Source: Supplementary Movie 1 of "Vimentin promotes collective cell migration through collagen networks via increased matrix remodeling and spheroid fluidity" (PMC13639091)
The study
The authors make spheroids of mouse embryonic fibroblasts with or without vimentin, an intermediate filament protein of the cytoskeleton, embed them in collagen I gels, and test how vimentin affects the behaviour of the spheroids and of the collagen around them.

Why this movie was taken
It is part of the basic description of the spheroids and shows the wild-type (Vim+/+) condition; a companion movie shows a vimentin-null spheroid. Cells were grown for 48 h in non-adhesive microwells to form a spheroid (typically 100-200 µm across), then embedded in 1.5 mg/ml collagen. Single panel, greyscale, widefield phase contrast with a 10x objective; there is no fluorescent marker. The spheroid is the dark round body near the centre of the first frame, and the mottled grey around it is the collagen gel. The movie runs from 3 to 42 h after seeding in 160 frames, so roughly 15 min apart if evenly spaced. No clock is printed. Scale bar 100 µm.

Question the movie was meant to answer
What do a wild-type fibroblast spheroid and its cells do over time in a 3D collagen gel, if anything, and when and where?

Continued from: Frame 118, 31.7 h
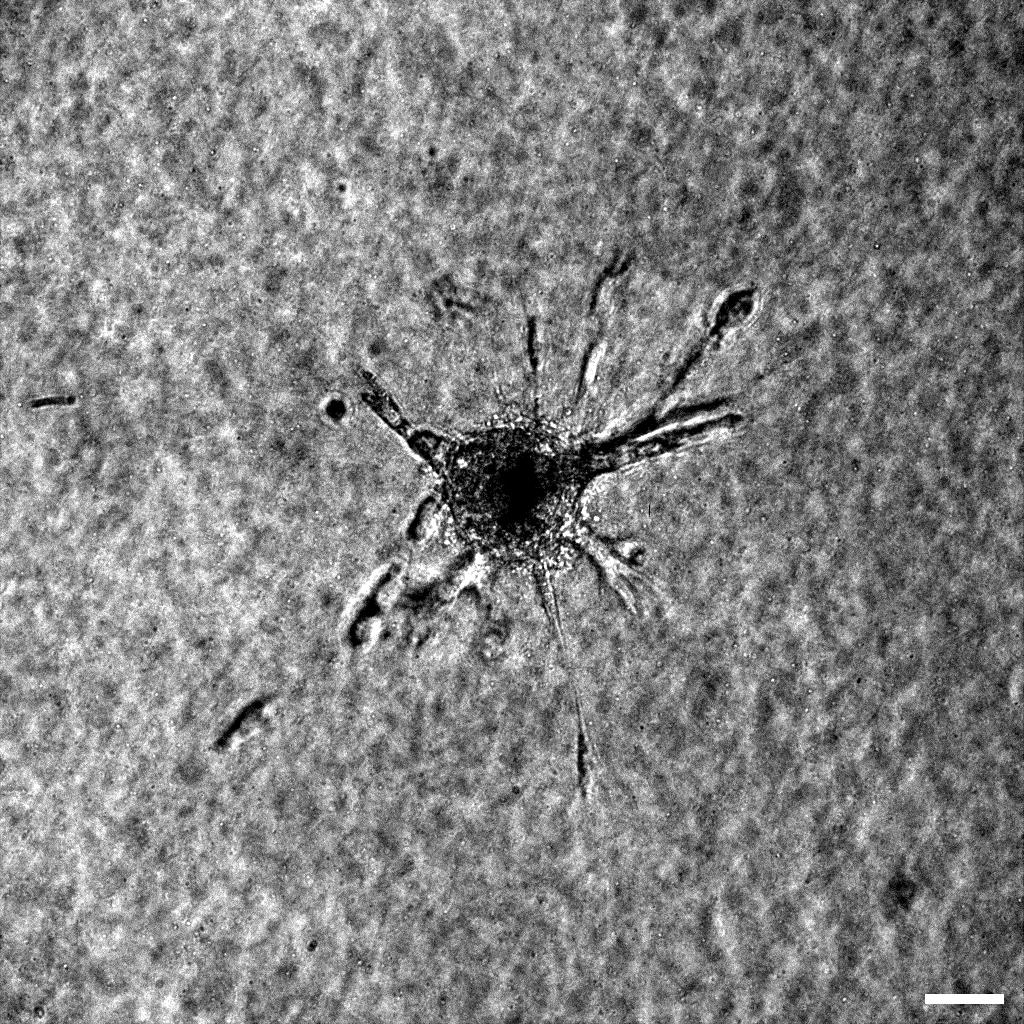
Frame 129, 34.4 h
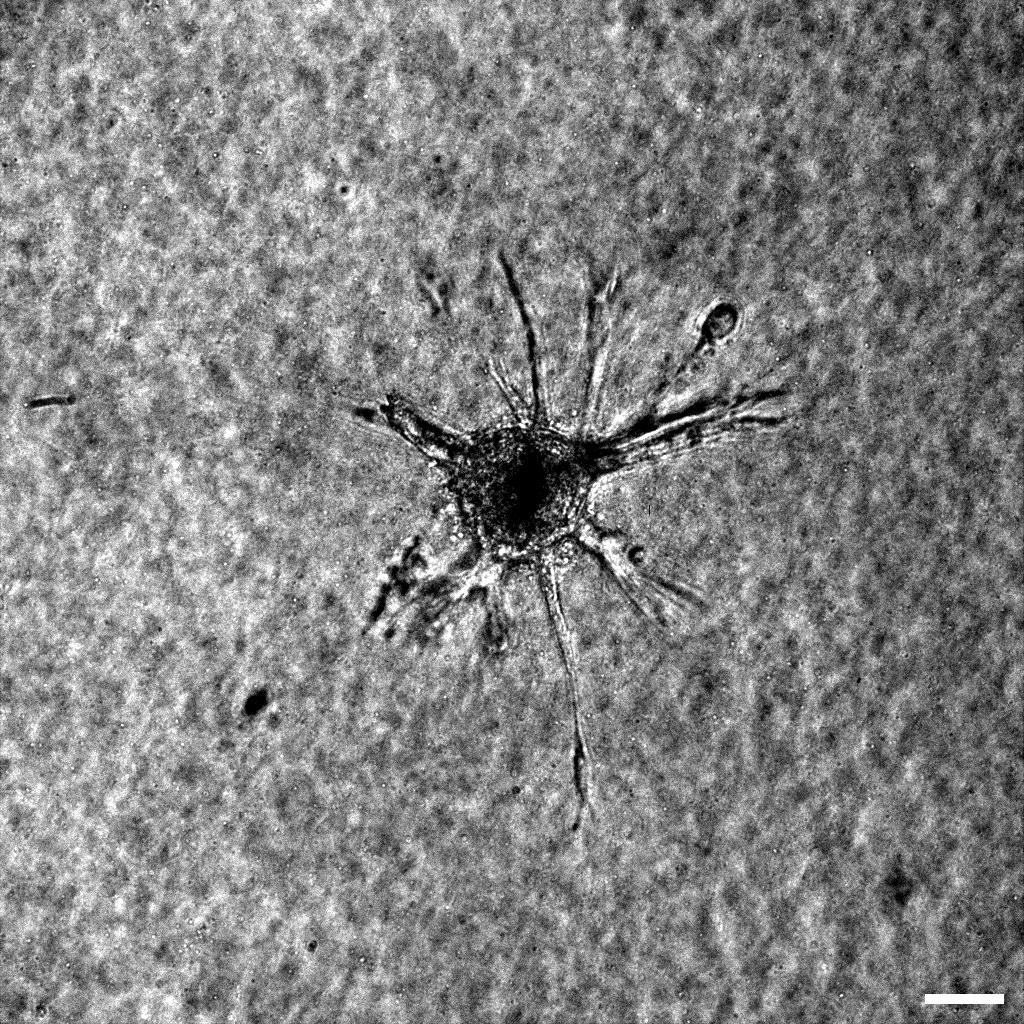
Attached strands advance while several escaped cells lose their hold. The body that broke from the core facing the leader resolves into two by 31.9 h, an elongated inner one and an outer sphere; the sphere stretches out again by 32.9 h and lines up with its partner, then both become ragged and thinner. This supports cells moving in file, although a recent division is possible. The opposite leader is compact by 32.9-33.2 h, elongated at 33.7-33.9 h and compact again by 34.4 h, without joining them.

On the early-protrusion flank, the freed cell's inward tail breaks into beads by 32.7-32.9 h and its body ends nearly round and slightly closer to the core, so that contact was probably a failing tether. The neighbouring strands gain about 60 µm, and the core drifts a further 6-10 µm toward them, consistent with stronger traction there. Meanwhile the gel moves in a little faster than before, to about 36 µm.

Elsewhere, the round body beside a strand turns two-lobed at 32.9-33.2 h, then elongates against its tip; a division is possible. A cell at that strand's base also rounds briefly at 32.2 h. A nearby process surges some 60 µm, mostly between 32.7 and 33.4 h, and the long process carrying a slender body creeps outward about 40 µm, still attached.

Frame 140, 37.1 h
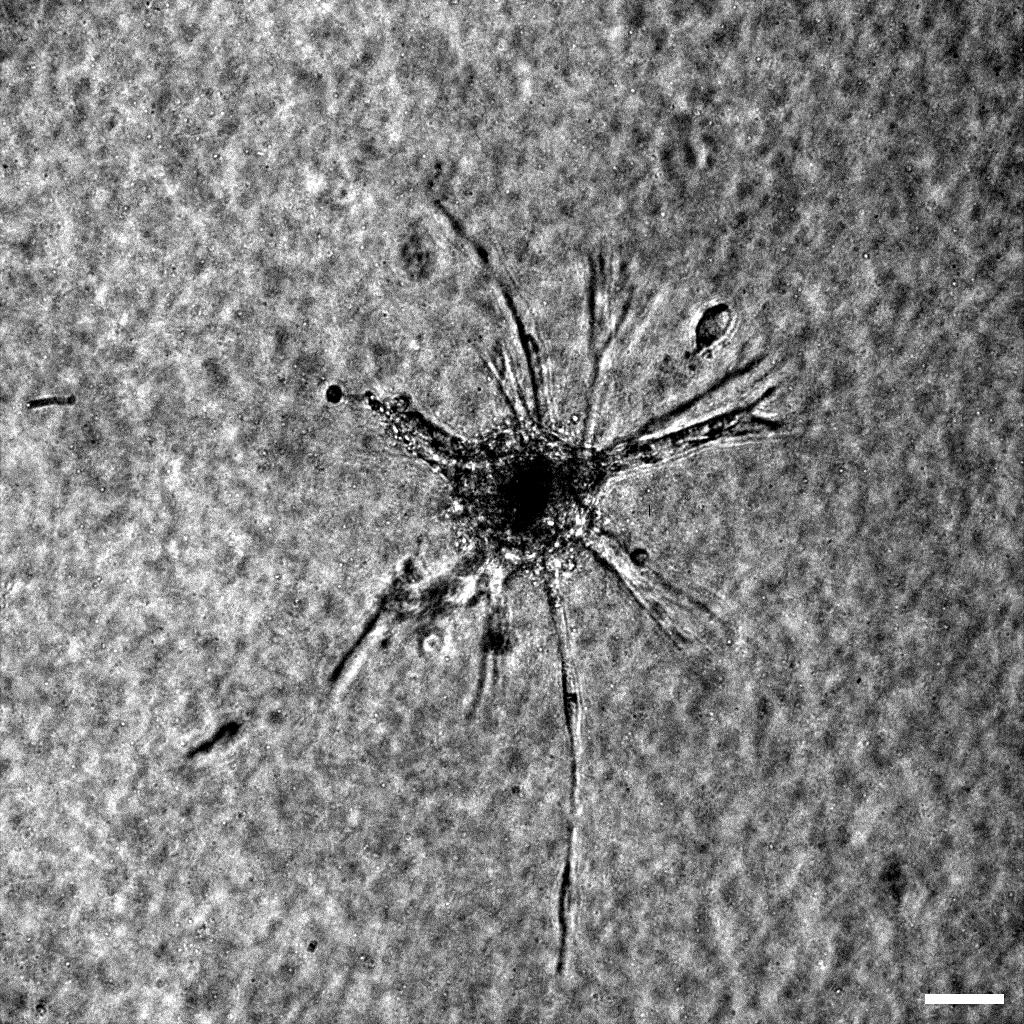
Invasion speeds up along some routes while other cells lose their hold, so each cell or strand seems to depend on its own grip. The long process with a slender body goes fastest: tip and body move outward together about 180 µm (some 70 µm/h), and the tip now lies about 520 µm from the core. A thread still joins them to the core, so this is probably a cell migrating with a long tail, or several in file.

On another side, an outer piece pulls ahead by 35.9 h, leaving a gap that is bridged again by 36.6 h; a follower may have reused its track, or a tail returned to focus. The opposite leader re-elongates and moves outward, so its compaction was temporary, and the ragged body behind it extends toward it again.

Meanwhile, one strand's tip breaks into round bodies, either blebs or detaching cells, and a faint cell beyond the rim rounds by 35.9 h. The thick strands spread apart without advancing. The core rim is more granular and is drawn out at strand bases, suggesting that traction and departure are loosening its surface.

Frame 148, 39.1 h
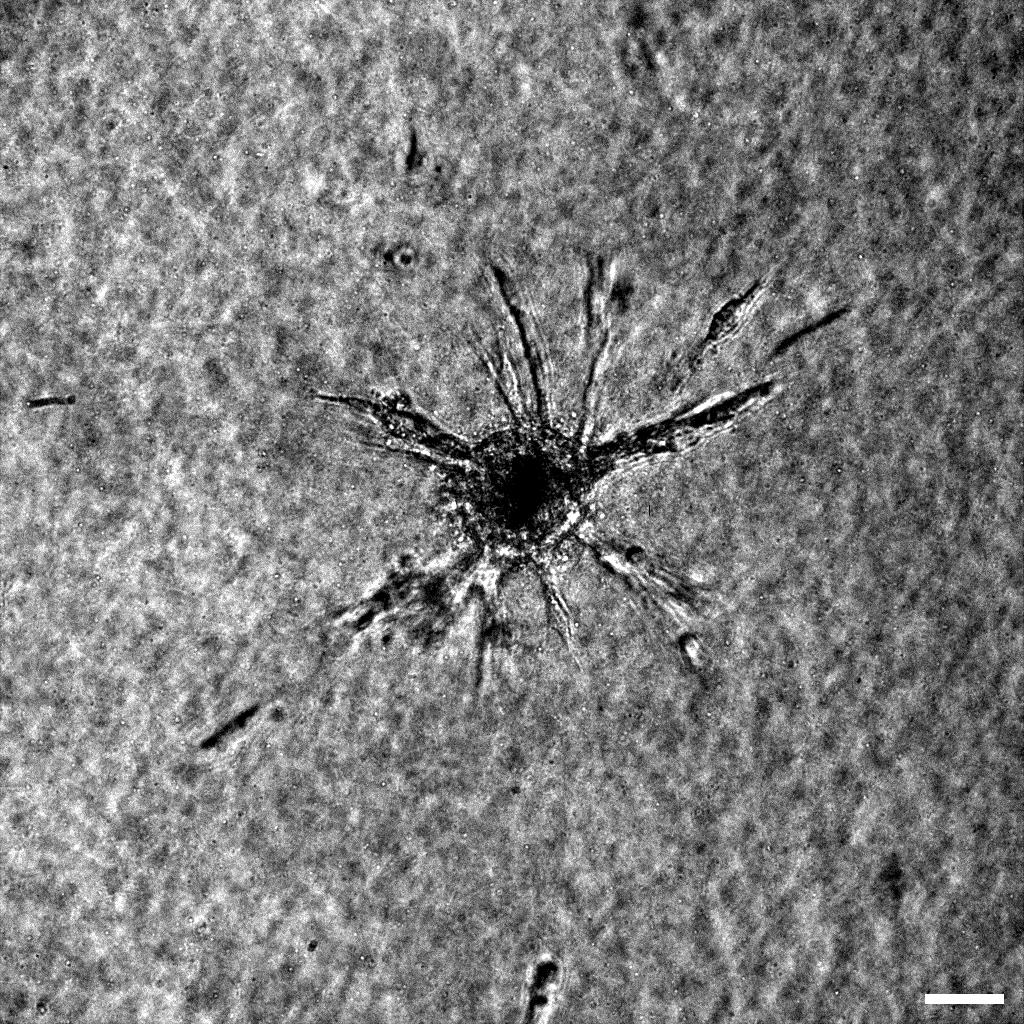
Several fibroblasts complete their escape by releasing their rears. The fastest invader breaks free between 37.8 and 38.1 h: its thread thins partway along, then some 230 µm of it clears within about a quarter of an hour while the tip barely moves, leaving a stub on the core. The front evidently held while actomyosin and stored tension recoiled the tail. A swelling that slid outward along the thread seems to become the rounded rear, so it was perhaps the nucleus or a merging follower. The rear then advances about 150 µm as the cell leaves view. The core, steady for an hour beforehand, moves about 6 µm away from this cell between 37.6 and 38.6 h, more than the gel around it. That recoil shows that the tether was under tension and pulled on the core.

On the early-protrusion flank, one strand prong becomes a separate cell by 38.8 h, and the rounded freed cell respreads at both ends, so it survived. Another strand loses its outer piece again. Elsewhere, a strand takes in its terminal round bodies and extends a fine process, favouring blebs or temporary rounding. The opposite leader slips inward slightly as the process behind it collapses.

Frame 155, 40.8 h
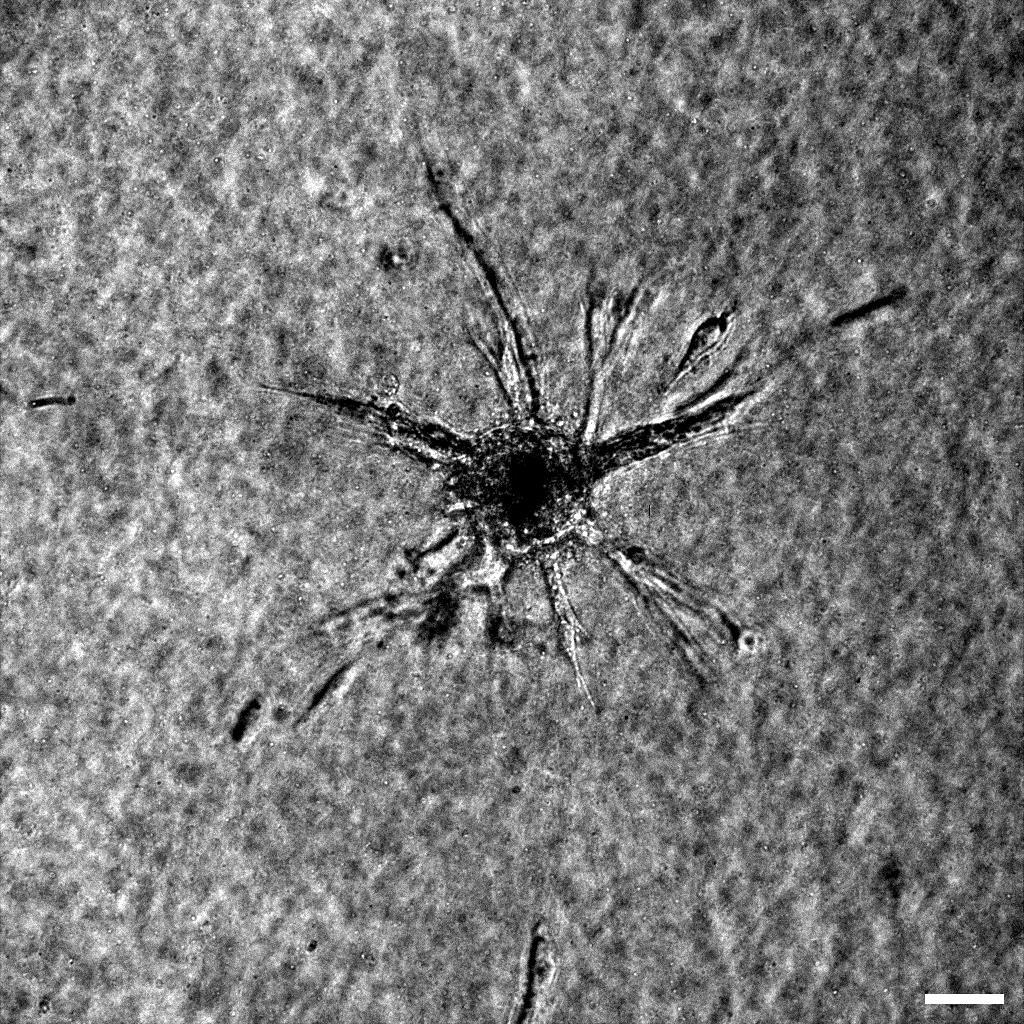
Invading fibroblasts are linking end to end and regaining routes just lost. The strand that lost its outer piece rejoins it: the gap narrows to a thin line by 39.8 h, then by 40.3-40.5 h becomes one process some 300 µm long. A follower advancing along the leader's track, while that cell reaches back, would explain so fast a gain; fusion need not be invoked.

On the early-protrusion flank, the newly separated cell crawls about 75 µm outward, with a faint trail behind it, while its parent strand splits a new prong. The freed cell's respreading fails by about 39.5 h: it becomes pear-shaped and stays near the same place.

On the opposite side, an elongated cell leaves the ragged cluster from 39.5 h and approaches the leader, which pulls in its front by 39.8 h and then reaches back inward, closing the gap to a few tens of micrometres. The fastest invader, still only partly in view far out, shortens to about 80 µm by 39.8 h, then stretches back toward the core to about 140 µm, though its full shape cannot be judged. Its former stub and another strand each extend about 60-70 µm. The gel has crept in to about 40 µm. The core remains cohesive.

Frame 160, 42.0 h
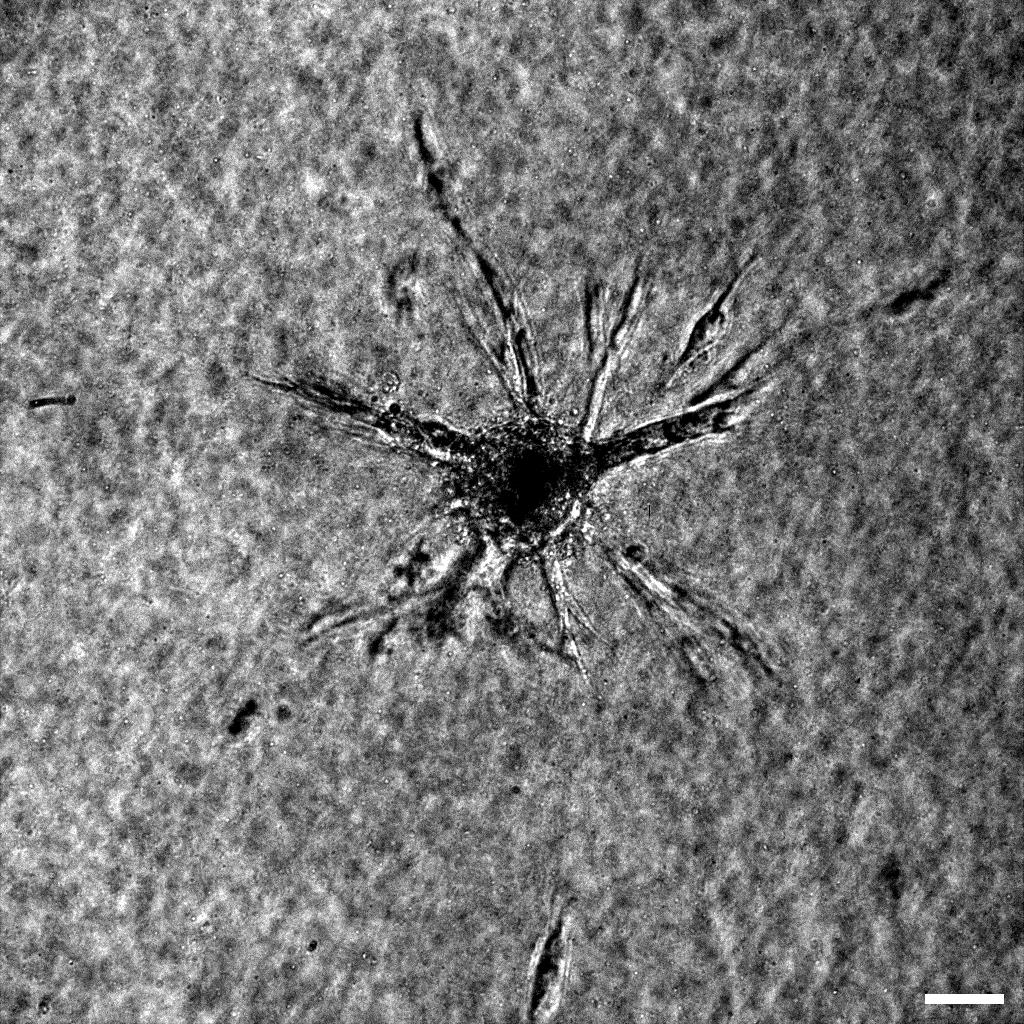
The fibroblasts end the movie still cycling between gripping, losing hold and gripping again. The elongated cell and the opposite leader come within about 10 µm of each other, or briefly touch, at 41.0 h; then the cell lets go, its tip recoiling some 80 µm by 41.3 h and withdrawing further to the ragged cluster. The fastest invader, partly out of view, shortens and thickens by 41.3 h and is a longer spindle again by 41.8-42.0 h; brief adhesion loss under actomyosin tension fits, and no daughters are seen.

On the early-protrusion flank, the escaped cell crawls another 50-60 µm outward, while the freed cell sends out a new pointed process of about 70 µm, so its failed respreading was temporary. The rejoined strand stays continuous as its outer body thickens and moves forward, and another strand absorbs its round tip body and extends about 50 µm.

Over 42 h, wild-type cells protruded by about 5 h, escaped from about 9-10 h, then invaded radially as strands and single cells around a core that persisted, some dividing on the way. Throughout, they drew the gel toward the spheroid, by about 40 µm from all sides. Vimentin's contribution needs the null comparison.

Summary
The spheroid behaves as a balance between cell-cell cohesion and each fibroblast's grip on collagen, and the cells pull the gel in while they move out. Integrin adhesion, protrusion and actomyosin contraction are the likely machinery, though none is labelled. At 3 h the aggregate was compact and nearly smooth. Processes about 50-60 µm long reached into the gel by 5.5 h, when the collagen had begun to shift inward, and the first cells separated around 9-10 h, from the opposite flank. By 17.7 h most of the rim was sending out strands or cells and the gel had moved in about 18 µm. Invasion was then episodic: fronts advanced, slipped back, rounded and respread, rears stayed tethered until they let go, and at least three cells near the rim divided between 23 and 25.5 h. The fastest invader moved at about 70 µm/h and shed its tail near 38 h. By 42 h thick strands radiated on several sides, single cells lay up to about 500 µm from the rim, and the gel had moved in about 40 µm. The core persisted, became granular at its edge and drifted roughly 30 µm toward the thick strands between 22 and 37 h.

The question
The movie answers this clearly for cell behaviour: wild-type fibroblasts leave the spheroid and invade the gel, as attached strands and as single cells. The 3.0 h frame shows the intact start, 17.7 h invasion from most of the rim, 24-25 h divisions, 37.1 h long tethered invasion, and 42.0 h radial strands with distant free cells. It also shows that the collagen is displaced: its texture converges on the spheroid from every side, fastest between about 8 and 22 h (1.3-1.5 µm/h). Fibre alignment is not resolved. Single-plane phase contrast misses cells out of focus and the core's interior. In the companion movie the vimentin-null spheroid stays compact, with only a few rounded cells beside it, and its gel drifts without converging; one spheroid of each kind suggests, but cannot prove, that vimentin matters.

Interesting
1. Rounding has more than one meaning here. Three cells rounded, split into visible pairs and respread within about two hours; others, including the leader, rounded and respread without daughters, as brief adhesion loss would produce. I am confident of the three pairs, less so of the other causes. A histone reporter would identify mitosis; paxillin imaging and myosin inhibition would test adhesion failure.

2. The gel moved inward almost equally from about 250 to 700 µm away, so traction seems to reach very far. When one tether broke near 38 h the core recoiled about 6 µm, showing that a single thread was under tension. Confidence is high for the inward motion, moderate for its flat profile, because widefield texture mixes depths. Beads in the gel and laser cutting of tethers would test it.

3. Strands persist at some exit sites, and processes enter paths just vacated (28.3 h) or regain lost pieces (40.3-40.5 h). Followers may reuse aligned or digested collagen. Confidence is low to moderate. Reflectance imaging of fibres, mosaic-labelled cells and protease inhibition would separate track reuse from refocusing tails.

